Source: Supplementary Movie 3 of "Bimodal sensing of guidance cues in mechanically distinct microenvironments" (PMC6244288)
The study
The authors print thin lines of type-I collagen on polyacrylamide gels of different stiffness, as parallel lines (one direction) or crossed grids (two directions), and film how breast carcinoma cells respond to these guidance cues, with or without drugs against parts of the cytoskeleton.

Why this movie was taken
It is the vehicle control (DMSO) on the stiff crossed grid. The cells are human MDA-MB-468 breast carcinoma cells on a gel of G' = 50 kPa. Collagen lines are 1 µm wide and 15 µm apart, at right angles. Two panels show the same field: left, transmitted light with the grid in red; right, transmitted light alone. Red marks the printed collagen pattern; no structure inside the cells is labelled. The printed clock (hours:minutes) runs from 00:00 to 03:51 over 78 frames, which works out at about 3 min per frame. There is no scale bar, but the grid spacing gives the scale.

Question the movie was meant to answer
How do untreated cells change shape and position over time on a stiff two-direction collagen grid, and how do their edges relate to the lines?

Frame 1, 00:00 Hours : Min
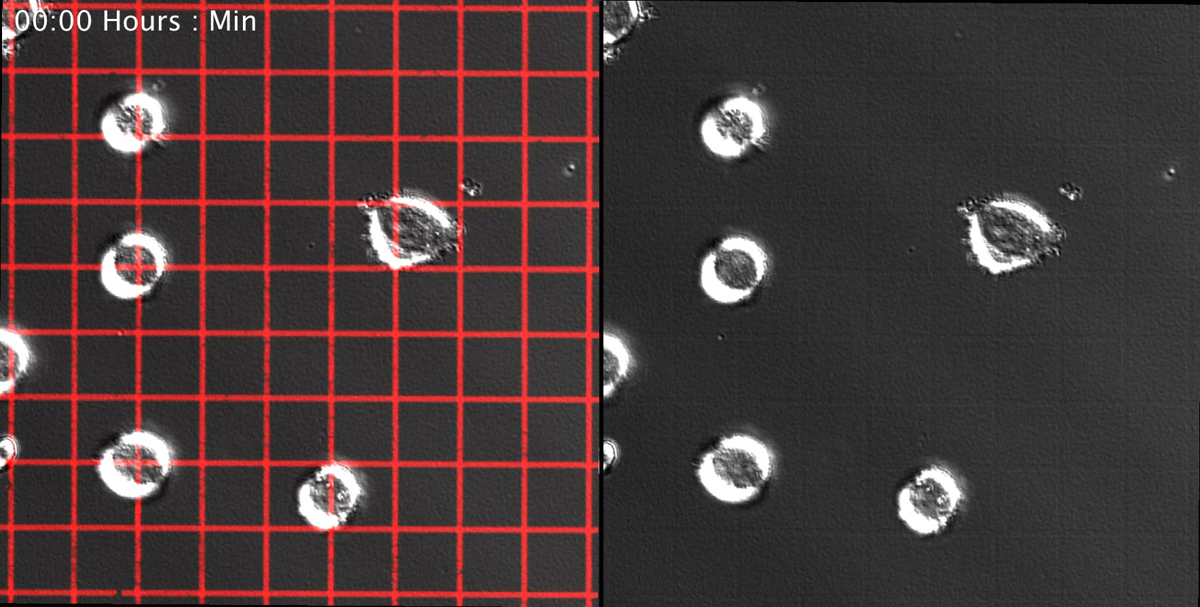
These MDA-MB-468 breast carcinoma cells can grip the surface only where integrins, the collagen receptors, meet the 1 µm printed lines; the polyacrylamide between should offer little or no adhesion. In adherent cells generally, bound integrins cluster into adhesions, Arp2/3-driven actin polymerisation pushes the membrane outward, and myosin II contracts actin bundles anchored at those adhesions. A stiff gel such as this 50 kPa one resists that pull, which usually strengthens adhesions and favours spreading. The crossed grid offers each cell two competing directions, so the experiment asks whether an untreated cell follows one line or spreads across several, bridging the bare squares between them.

Most cells are still in an early, weakly spread state: they are rounded, about one grid spacing (15 µm) across, and their thick, steep margins refract light strongly. They already sit over collagen, two of them almost centred on crossings and another on a single line, so they have probably made first contacts there. One cell is further along, flattened into an angular shape with corners near a crossing and neighbouring lines, which suggests that it is anchored at those points with its cortex under tension between them. Its ragged, blebby margin suggests an active cortex, but a single frame cannot show movement.

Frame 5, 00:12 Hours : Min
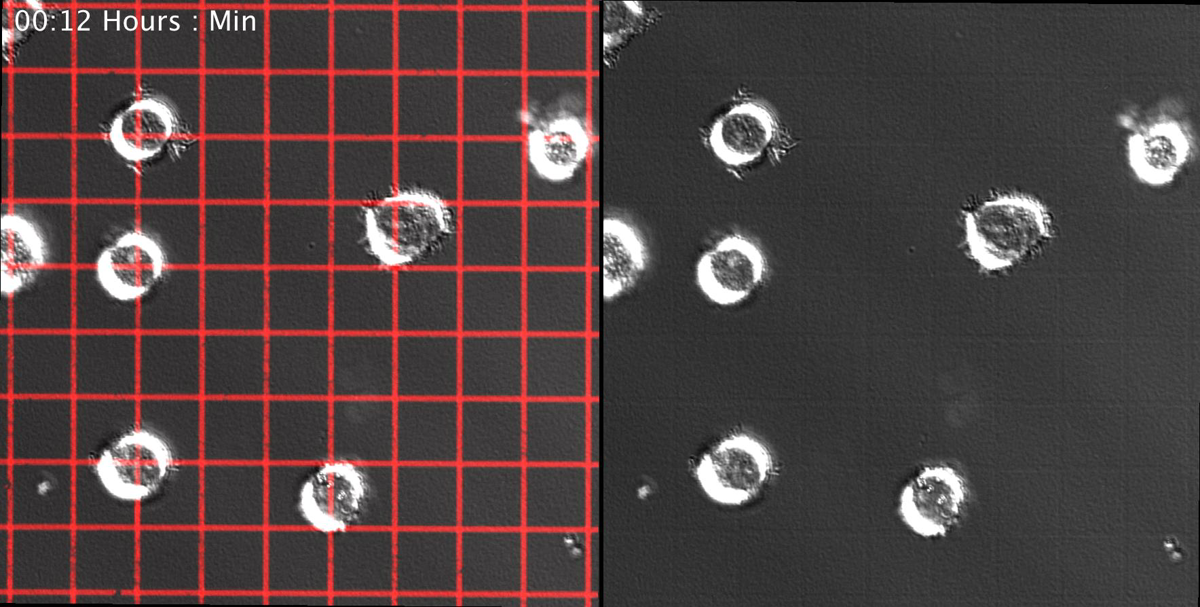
The cells are sorting into those that have gripped collagen and those that have not. Several round cells appear in one frame and are gone by the next, too fast for crawling, so they are still suspended and drifting. The cells over lines hold their places against the same fluid motion, which supports the idea that they made early contacts.

The uppermost round cell near a crossing goes furthest. It shifts slightly to centre on the crossing, and its ragged protrusions, at first scattered, become by 00:12 four small tufts roughly along the four collagen arms. Its edge is probably probing all around, with protrusions lasting only where integrins bind collagen. The lowest left cell shows a small tuft along its line; the other two round cells barely change.

The angular cell draws in its pointed side and rounds up while its fringe keeps changing, so its corners were less firmly anchored than I suggested. Cortical tension probably outpulled weak adhesions there.

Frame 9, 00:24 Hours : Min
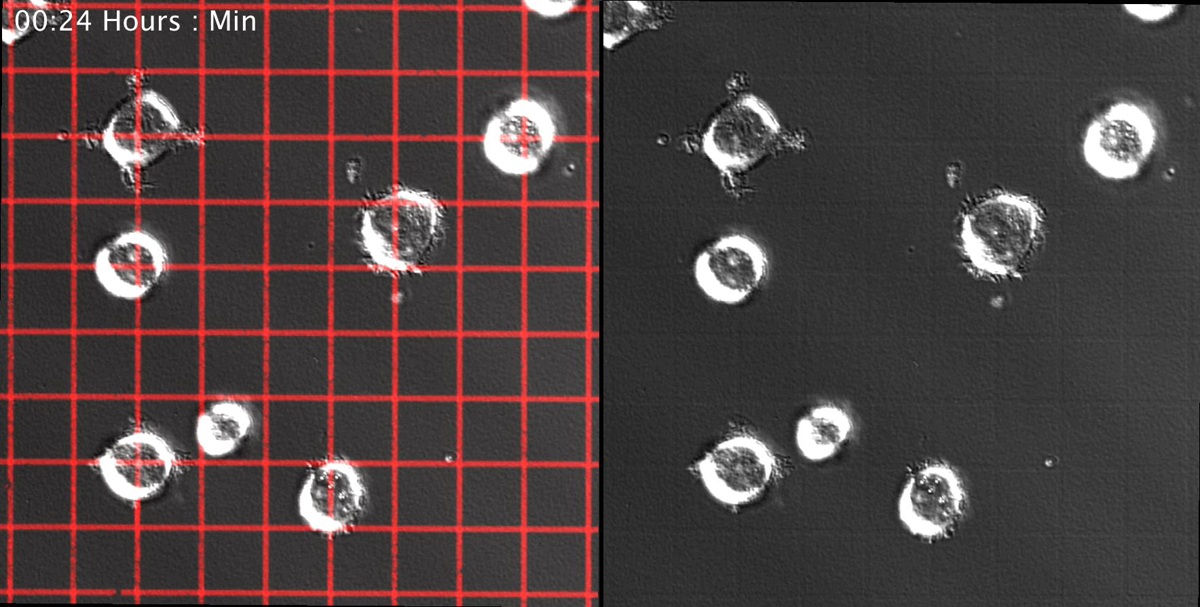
The uppermost cell has gone from probing to committed spreading, and it uses all four collagen arms at its crossing. Its tufts lengthen step by step along the lines, the longest reaching roughly one grid spacing from the centre, while no lasting protrusion enters the bare squares. Actin polymerisation probably pushes each ragged tip forward as new integrin contacts hold it. The body turns from round to diamond-shaped with corners at the arms, and its bright margin thins as it flattens. Edges straightening between corners suggest a contractile cortex pulled taut across non-adhesive gel.

The lower left cell follows later, growing tufts along several arms while its body stays round. The middle-left cell also sits over a crossing yet remains smooth, so position alone does not set the timing; adhesion or cell state probably differs. The formerly angular cell keeps remodelling a fringe around most of its edge, without clear line-guided arms. Other round cells still drift past.

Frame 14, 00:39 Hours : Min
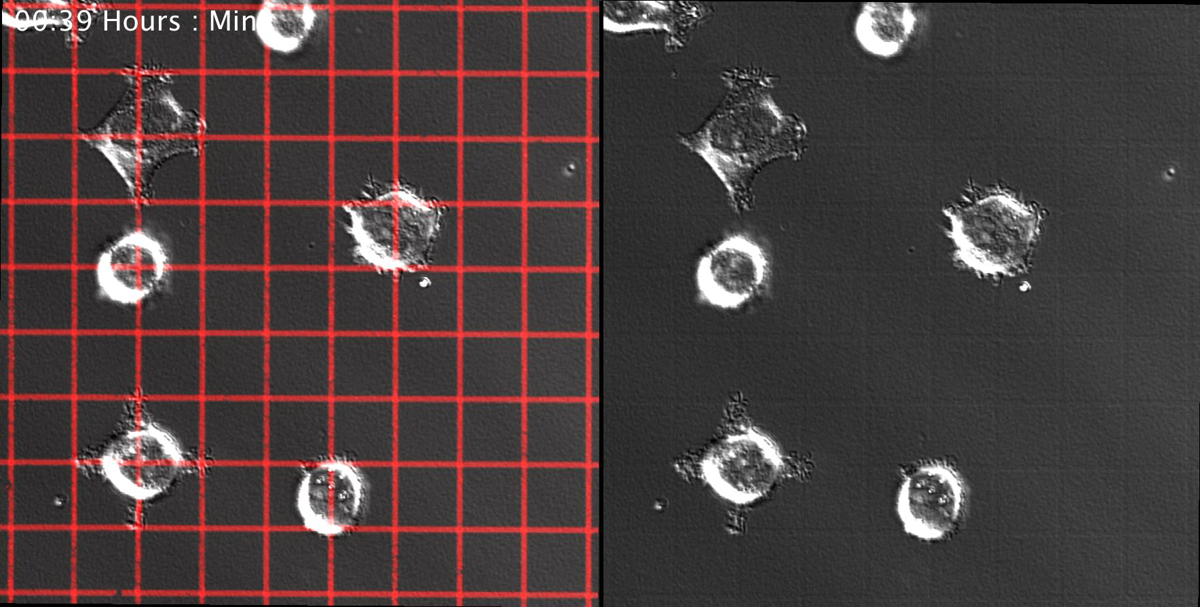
The uppermost cell has moved from sending out arms to spreading its whole body across the crossing. Its arms reach the four neighbouring crossings, and the body flattens between them, losing most of its steep, bright margin as its edges turn straight to concave over bare gel. Inward-curving edges pinned at the tips fit a contractile actin cortex pulling against adhesions on the collagen. The curve alone does not measure myosin activity, though: on cross-shaped patterns another cell type forms such arcs even without myosin IIA (PMC8391736). By 00:39 the top and right tips broaden sideways along the perpendicular lines they have met, while the other two stay narrow, so new crossings probably offer fresh integrin contacts and a choice of direction.

The lower left cell repeats the sequence about 15 minutes behind: four arms lengthen along the lines before its still-round body flattens. Protrusion therefore seems to precede body spreading.

The formerly angular cell becomes polygonal again, with a lasting corner on a horizontal line, which suggests firmer anchorage than before, though it lacks long arms. The middle-left and lower right cells barely change.

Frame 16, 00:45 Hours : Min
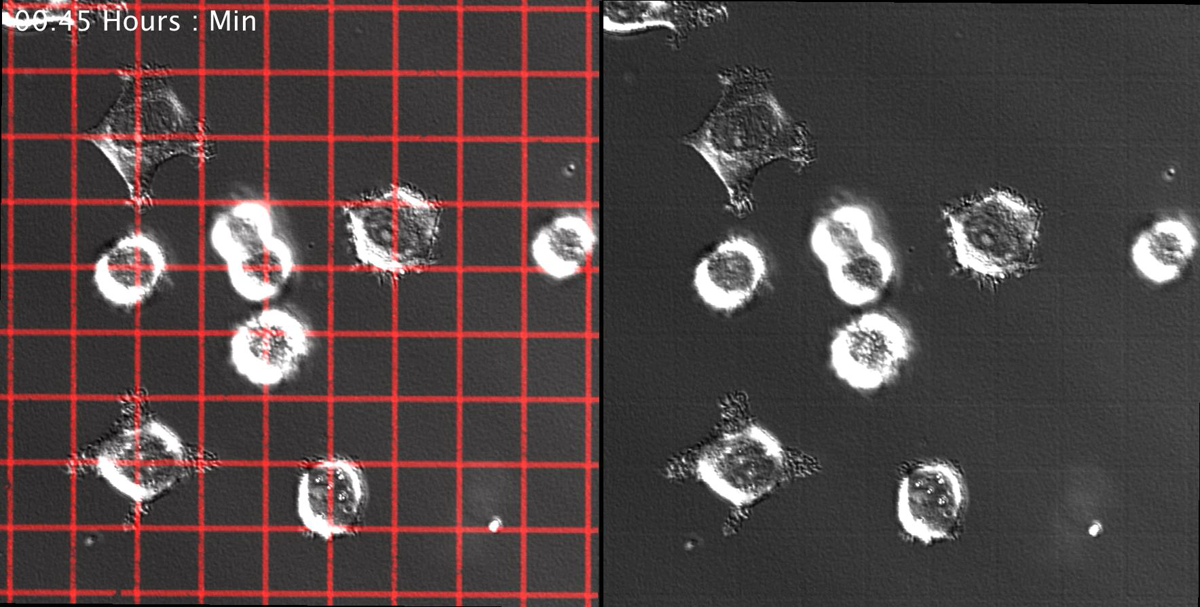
The spreading front is passing to the slower cells, while the first one settles into tension across its crossing. The lower left cell's arms change little in reach, but its body starts to follow: its outline goes from round to diamond-shaped between the arms and its bright margin thins. This supports protrusion first, body flattening second, probably as contacts in the arms give the cortex something to pull against.

The formerly angular cell flattens further into a polygon, its internal detail clearer and its rim thinner. Its two upper side corners sit on one horizontal line and its lower edge reaches the next, so I understated its guidance: its corners do use collagen, though without long arms. Short spiky protrusions still surround it, probably continued probing.

The uppermost cell keeps its concave edges and anchored tips. The middle-left cell stays round. A paired cell and several single round cells enter or shift by a grid spacing or more within minutes, so they are still suspended; whether the pair is dividing or merely attached is unclear.

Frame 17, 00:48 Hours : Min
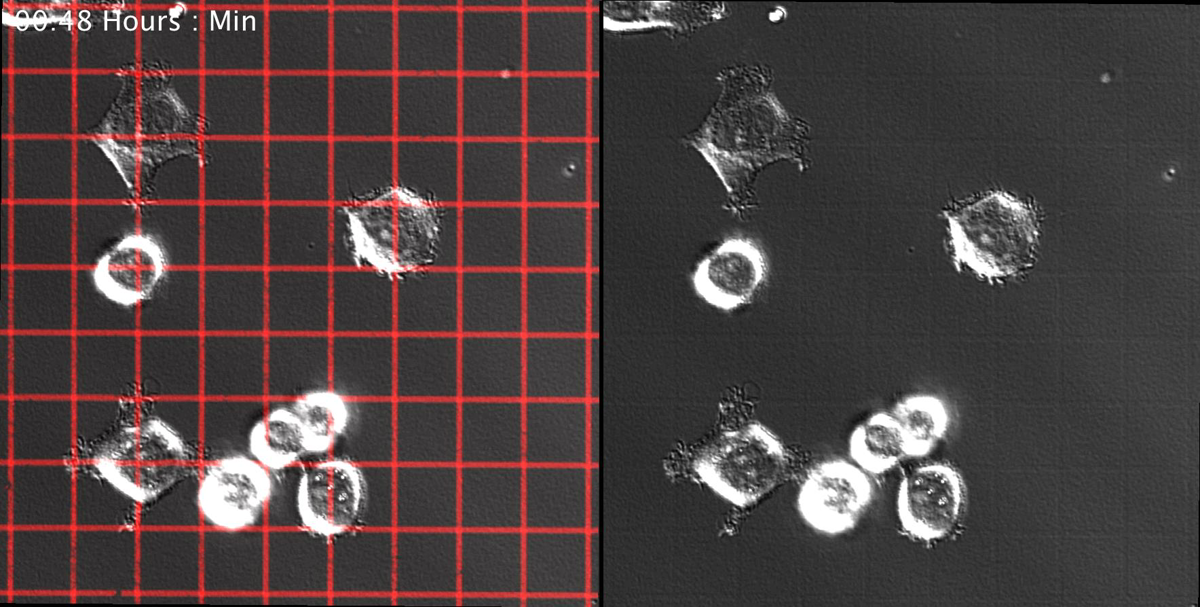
The unattached cells are still carried by the fluid, while the gripped cells hold their places on the collagen. The pair and the single round cell beside it move together by over two grid spacings, roughly 35-45 µm in 3 minutes, far faster than carcinoma cells usually crawl, and the round cell at the far right has left the field. The pair turns as it travels but stays joined, now as two distinct round bodies. It could be adhering cells or recently divided daughters; no division is visible. These cells now lie beside the lower right cell and near the lower left cell's right arm, but nothing yet shows that they have attached.

The lower left cell's body becomes squarer, with straighter edges between its four arms, as expected if cortical tension is increasingly borne at those anchors. The formerly angular cell loses some of its sharp right-side outline, so its corners there were less lasting than I suggested. The uppermost and middle-left cells barely change.

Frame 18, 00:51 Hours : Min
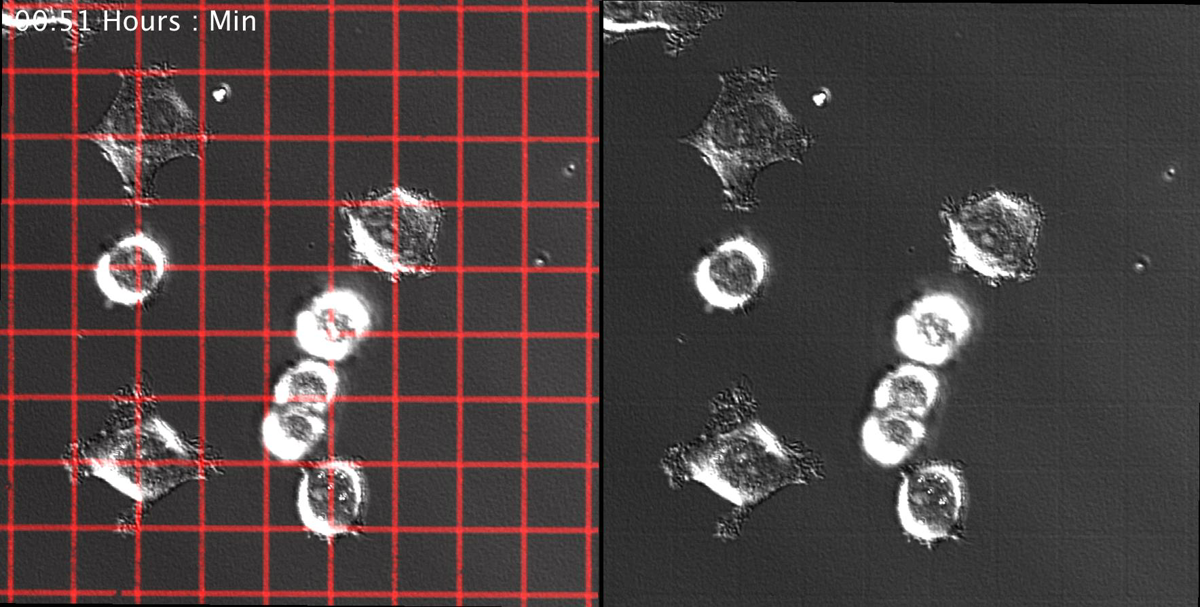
The lower left cell now draws its body out into its arms, so spreading is catching up with protrusion. Its right corner extends along the horizontal line behind a longer, broader ruffling tip. The bright rim thins on that side and the lower right edge begins to curve inward over bare gel, as expected if firmer contacts let the cortex pull between anchors. The uppermost cell keeps its anchored tips while its lower left rim dims, suggesting further flattening.

The single round cell and the pair swing round as a chain of three, keeping the same order. The single cell travels about 45 µm while the pair mostly turns in place, its lower member near the corner of the lower right cell. Fluid is probably turning cells stuck to one another; a weak tether to that corner is possible but unproven.

The formerly angular cell regains right-side corners, so the loss I noted was brief remodelling. The middle-left cell stays round, with only fine spikes at its lower edge.

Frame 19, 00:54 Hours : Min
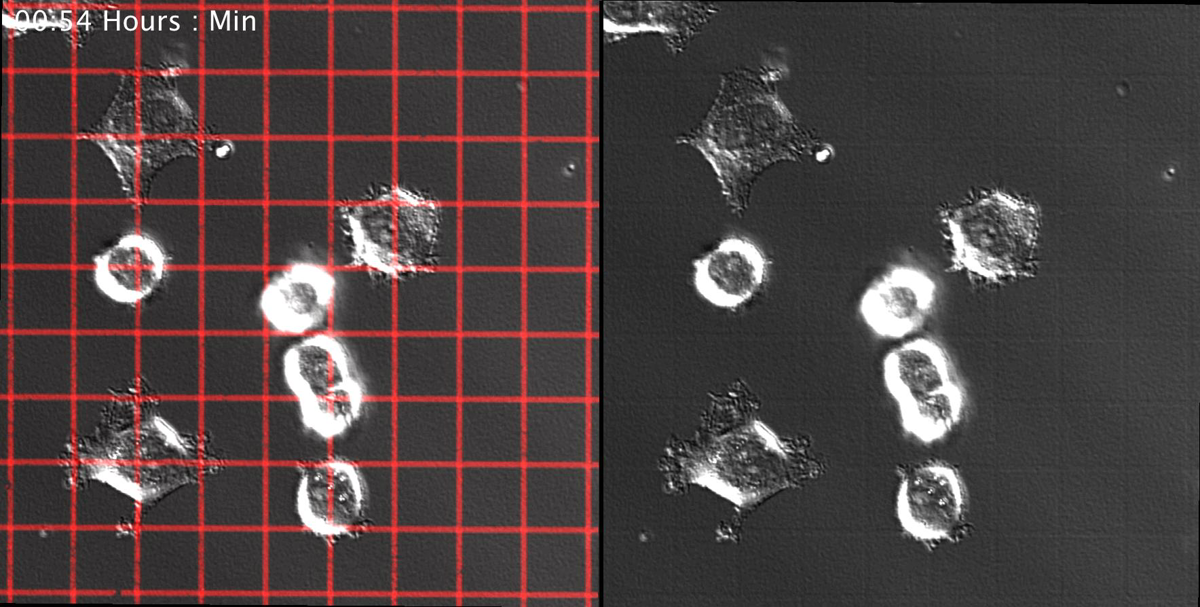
The lower left cell now starts to spread along the lines that its arms meet crosswise. Its left end widens along the vertical line at the neighbouring crossing, from about 12 to 15 µm since 00:51, and its upper arm fans out along a horizontal line by a similar amount. The arms themselves hardly lengthen, and the right tip only becomes more lobed as the body corner there pulls back slightly. A new line at a crossing probably offers ruffling membrane fresh integrin contacts, as in the uppermost cell earlier.

The uppermost cell remains stretched between its anchors. Its lower tip narrows from a blunt end to a taper along the vertical line, its left tip lengthens slightly along the horizontal line, and its lower right edge stays concave over bare gel.

The middle-left cell now shows small spikes on both sides at the horizontal line, perhaps its first guided protrusions, and the lower right cell has a small tuft where its lower right edge meets a line. Both are tentative after one frame.

The chain of three swings again but shifts only about 10 µm, much less than before. It may be settling or weakly tethered, but its thick, steep rims show no spreading.

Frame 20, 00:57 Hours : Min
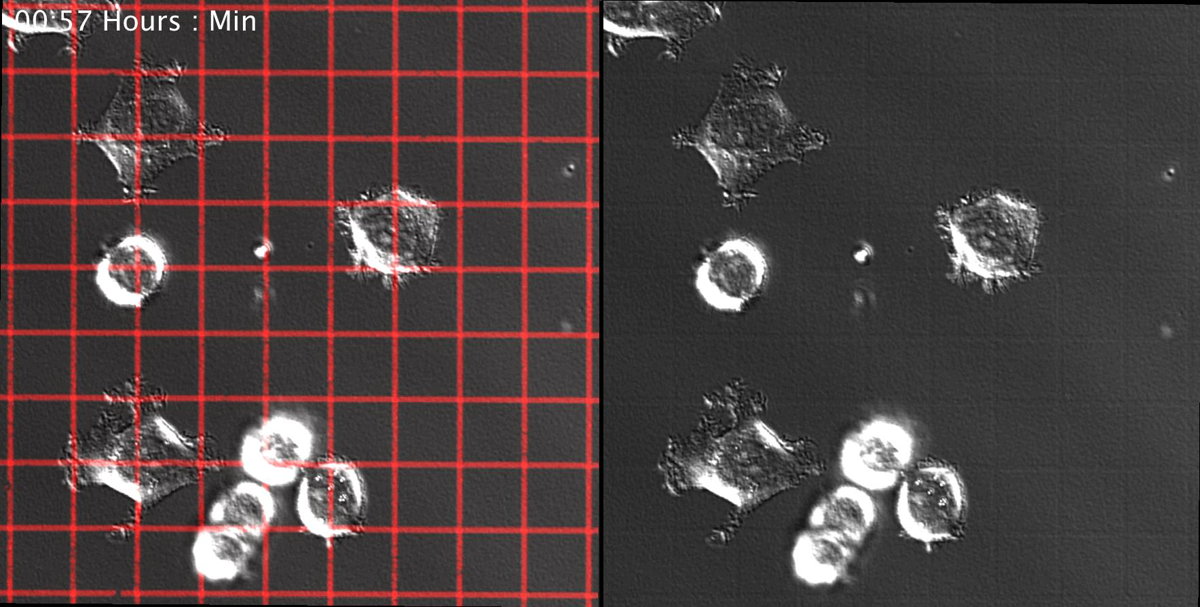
The lower left cell keeps branching at the crossings while it draws its body into its right arm. Its upper arm now spreads both ways along a horizontal line, and one branch points toward the upward branch of its left end, with bare gel enclosed between them. On the right, the ruffled lobes shrink to a taper and the lower right edge runs longer and straighter over bare gel, so contacts in that arm are probably bearing more tension.

The uppermost cell keeps all four anchors. Its right arm now reaches beyond its crossing, about 3 µm further along the horizontal line than at 00:51, while its lower tip shortens slightly and turns ragged; the taper I described was one phase of extension and withdrawal along the line.

The lower right cell loses much of its tuft but extends a short spike down the vertical line beneath it, probably still testing collagen. The middle-left cell's paired side spikes do not persist, so they were not lasting guided protrusions.

The chain of three moves about 35-40 µm, too fast for crawling, so it had not settled. Its single cell now abuts the lower right cell, but contact alone does not show adhesion.

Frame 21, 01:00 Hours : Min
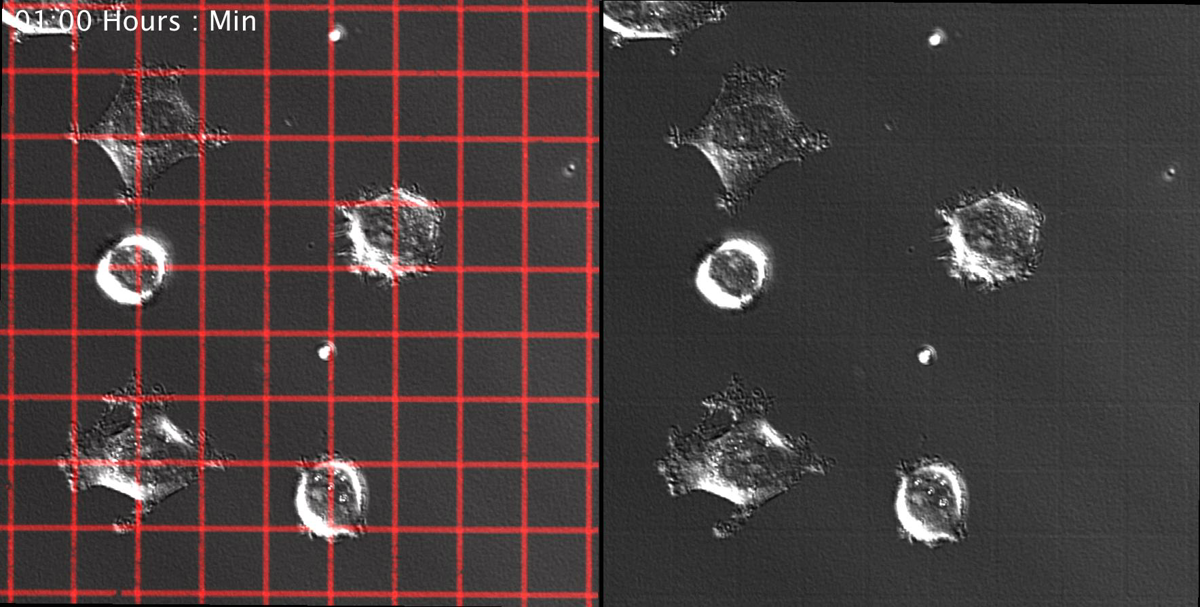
The chain of three has left the field within one 3-minute frame, so those cells never gripped the collagen, and the tether I raised to the lower right cell either did not exist or did not hold. The lower right cell stays in place after their contact, which fits real anchorage. It loses its single downward spike, but its ragged fringe now broadens along the lower edge and persists at the top, the two ends lying near neighbouring crossings on one vertical line. It is probably testing both, though its sides stay steep and its body has not flattened.

The lower left cell turns two of its arms into T shapes: its left end and its upper end each spread about 18 µm along the line they meet crosswise, and its right tip gains a little along its own line. New anchors are therefore being laid at neighbouring crossings before the sheet between them fills.

The uppermost cell's lower end narrows to a taper near its crossing, its left tip reaches slightly further and its lower left edge curves in more sharply, as expected if tension builds between contacts that hold.

The formerly angular cell has fine spikes on its left side, either new filopodia or fibres left by slight retraction. The middle-left cell remains round.

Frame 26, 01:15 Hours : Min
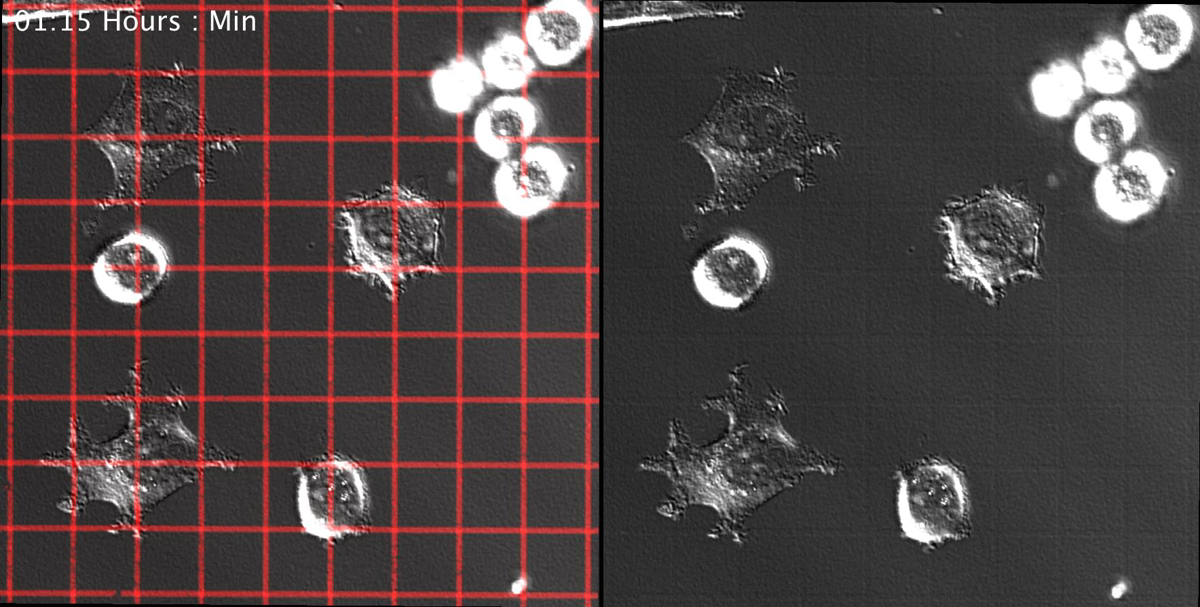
The lower left cell now spreads its whole body, reaching the stage the uppermost cell passed earlier. Its steep, bright rims fade, its body flattens into a star, and its upper and left arms lengthen beyond neighbouring crossings. Smaller tips splay along intersecting lines while the edges between them curve inward over bare gel. New integrin contacts probably support each branch while contractility tightens the edges.

The uppermost cell redistributes its anchorage: its left tip withdraws about 4 µm, its right end reaches further and branches down a vertical line, and its lower end widens sideways near a horizontal line. The left contact I described as holding therefore gave way.

The formerly angular cell gains a lower corner on a vertical line from about 01:09. Its left spikes give way to a straighter edge, so it is probably pulling between firmer contacts.

The middle-left cell stays round and the lower right cell barely flattens. Five clustered round cells arrive within one frame, evidently adrift.

